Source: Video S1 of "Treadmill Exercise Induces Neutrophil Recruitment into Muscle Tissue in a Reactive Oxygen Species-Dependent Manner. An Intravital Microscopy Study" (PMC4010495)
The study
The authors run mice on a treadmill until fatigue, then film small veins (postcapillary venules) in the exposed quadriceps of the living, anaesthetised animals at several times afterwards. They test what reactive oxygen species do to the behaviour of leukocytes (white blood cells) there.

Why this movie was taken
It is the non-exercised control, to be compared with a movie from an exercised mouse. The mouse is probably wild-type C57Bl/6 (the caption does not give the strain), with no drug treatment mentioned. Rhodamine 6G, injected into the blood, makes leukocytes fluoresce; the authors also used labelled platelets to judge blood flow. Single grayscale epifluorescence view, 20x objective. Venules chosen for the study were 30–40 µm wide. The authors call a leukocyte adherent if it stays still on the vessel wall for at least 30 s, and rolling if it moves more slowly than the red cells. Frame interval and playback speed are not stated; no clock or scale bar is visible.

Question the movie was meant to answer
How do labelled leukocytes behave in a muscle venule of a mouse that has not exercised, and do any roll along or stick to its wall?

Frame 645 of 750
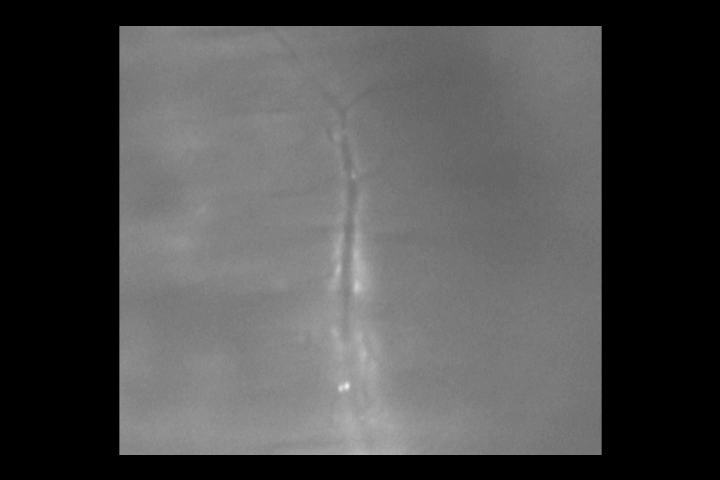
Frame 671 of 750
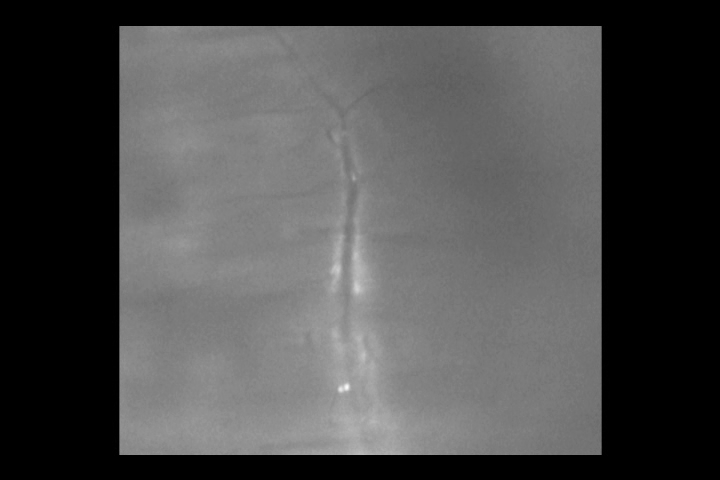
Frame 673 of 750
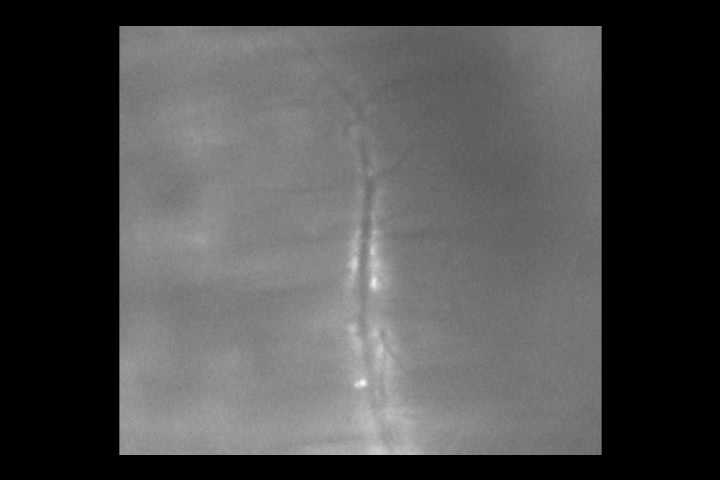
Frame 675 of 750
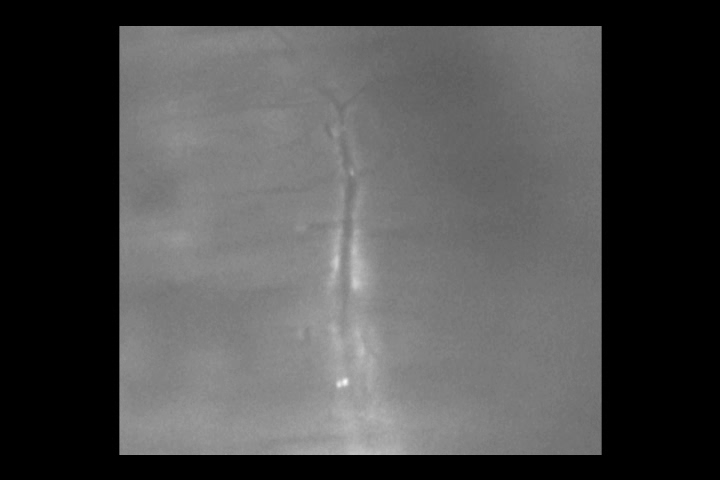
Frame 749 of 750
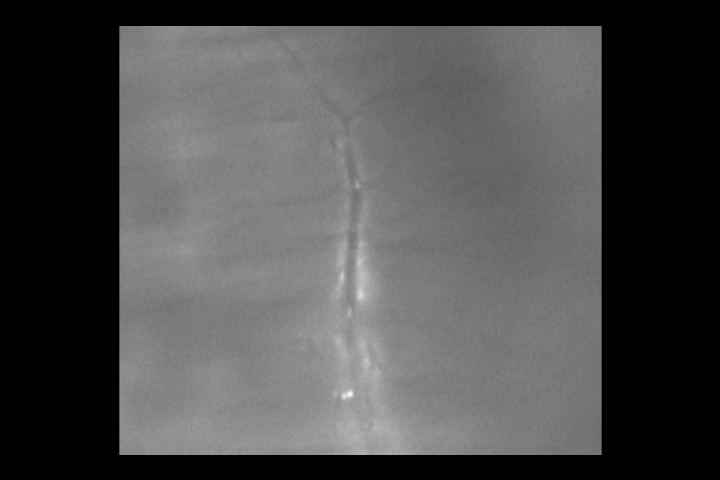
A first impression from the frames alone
A leukocyte creeps along an unexercised venule and slows further, in a lumen where other cells pass far faster. Frames: a labelled cell enters from a capillary, is swept about two lumen widths, then covers only about three lumen widths from 683 to 749, slowing after about 705. Other labelled cells in this lumen go roughly fifteen to twenty times faster. Knowledge: selectin bonds make leukocytes roll, and surgical exposure can switch on P-selectin. Inference: this is braked rolling, or even slow intraluminal crawling, in the control. It lies over the middle of the column rather than at an edge, so it is probably held on the upper or lower wall, where edge-based scoring could miss it. A switch of cells during the frozen frames 699–703 is not excluded.

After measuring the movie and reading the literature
A white cell rolls slowly in resting muscle
In one film of a mouse that had not exercised, one of five clearly visible white blood cells in a small muscle vein drifts along roughly ten to twenty times more slowly than three others, which looks like the ordinary background rolling that the paper already counts in its control animals and pictures in its own figure.

What cannot be tested comes first: this file has no clock, scale, depth, red-cell speed or blocking antibody, so rolling by adhesive bonds is inferred, and P-selectin or surgery as the cause is untested.

The slow cell is real. After tissue motion is removed it is a compact spot in the dark lumen from frame 683 to the end, moving 23 px, about two lumen widths. It reaches the lumen from a left side capillary. Of five bright cells followed in this lumen it is the only one slow throughout; one stops and three are fast. The automatic count missed one visible fast cell, so five is a lower bound. The fast cells move about 9 to 28 times faster, depending on the stretch. Dim tracks of intermediate speed also exist, so slow and fast are not cleanly separated. The cell slows only after about frame 717 and may partly recover.

The frozen frames are a recurring recording fault in both epifluorescence movies. Over 699-703 one hidden interval of about 14 frames explains both the slow and the fast cell's jump. The next freeze hides no extra time (7.1 frames against 8 shown), so a swap of cells is unlikely but not excluded.

Ordinary rolling is the best reading, about 75%. Ten hand-chosen slow cells in the exercised movie move at 0.43-0.72 px per frame, all a little faster than this one. Crawling, at about 10 µm per minute, would be far slower if playback is near real time, which is assumed. Mechanical hindrance of a cell fresh from a capillary remains possible. Contact with the upper or lower wall cannot be judged in a lumen two to three cells wide.

The paper already covers this. It plots control rolling at about 10 to 26 cells per minute (Figs 3A, 5B, 5F, 6A, S1C), and its control image, Fig. 4A, shows the arrangement of frames 699-703 with this cell. The passages read contain no edge-only scoring rule. Single-cell speeds are not given.

The nearest opened paper, PMC2217554, reports rolling attributed to surgical trauma in unstimulated mouse cremaster venules. Left as new is one cell's track in unexercised quadriceps. The idea that capillary mouths seed rolling has one cell for it and one against: the overtaker also came from a side capillary and went on fast.

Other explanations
Mechanical hindrance or deformation without bonds (about 10%): elongated, just left a capillary, in a lumen 2-3 cell widths wide; against, a neighbour passes freely. Not separable without a block.
Separate slow vessel above or below (about 7%): it follows the lumen axis where a side capillary joins; single-plane epifluorescence cannot exclude it.
Intraluminal crawling (about 5%): published crawling is about 10 µm/min (PMC4007766). With assumed near real-time playback (tissue motion repeats every ~15 frames) and an assumed 1-2 µm/px, this cell moves at about 4-20 µm/s, at least twenty times too fast. Rests on assumed scale and rate.
Cell swap during 699-703 (about 10%, not exclusive of rolling): one hidden interval of about 14 frames fits both cells and the slow cell's shape is unchanged; but other freezes hide less time (7.1 frames at 735-743; median 7 in Video S2), so this is a consistency check, not proof. If swapped, each piece (683-699, 705-749) is still slow.
Drift, focus or bleaching: rejected; landmarks were registered and the stopped cell stays within about 1 px over 671-749.

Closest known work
Nearest: PMC2217554 (opened), unstimulated mouse cremaster venules of about 32-34 µm, rolling flux about 20%, attributed to surgical trauma and P-selectin. Same: unstimulated, surgically exposed mouse muscle with rolling and some adhesion. Differs: cremaster, chimeric and heterozygous mice, many cells, known scale. Left as new: only one cell's track in unexercised quadriceps.
PMC4010495 (source, opened): same movie; counts control rolling and pictures this cell; no speeds found.
PMC4396399 (opened): surgery-induced, P-selectin-dependent rolling in cremaster; tests the molecule.
PMC3102115 (opened): same model with per-cell velocities and a critical-velocity test.
PMC6008471 (opened): adhesion favoured where capillaries open into venules, and slow rolling with red cells in a device; inflamed brain and in vitro.
PMC4007766 (opened): crawling at about 10 µm/min.
PMC7700516 (opened): cremaster and ear rolling, about 53-57 µm/s; its text is ambiguous about which group the 53 belongs to.
PMC3603207 (opened): cremaster rolling 55-64 µm/s after KC.

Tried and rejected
Cell swap: tested by jump sizes at freezes; favours one cell but the later freeze does not show the same hidden time. Video S2 freezes gave a median of 7 equivalent frames for 6 displayed, some near 12 or 16 and one failed match at 0. Midline position as evidence for upper or lower wall contact: rejected, lumen only 2-3 cell widths. Physical scale from the stated 30-40 µm: would make cells about 11-19 µm wide, so the vessel may be narrower or the dark band is not the full lumen; no scale adopted. Automatic track count: missed a visible overtaking cell, so the count of 5 is a lower bound. Steady braking towards arrest: rejected, speed partly recovers. The first version's 2.5 px/frame lower bound for other cells was wrong for dim tracks (about 2).

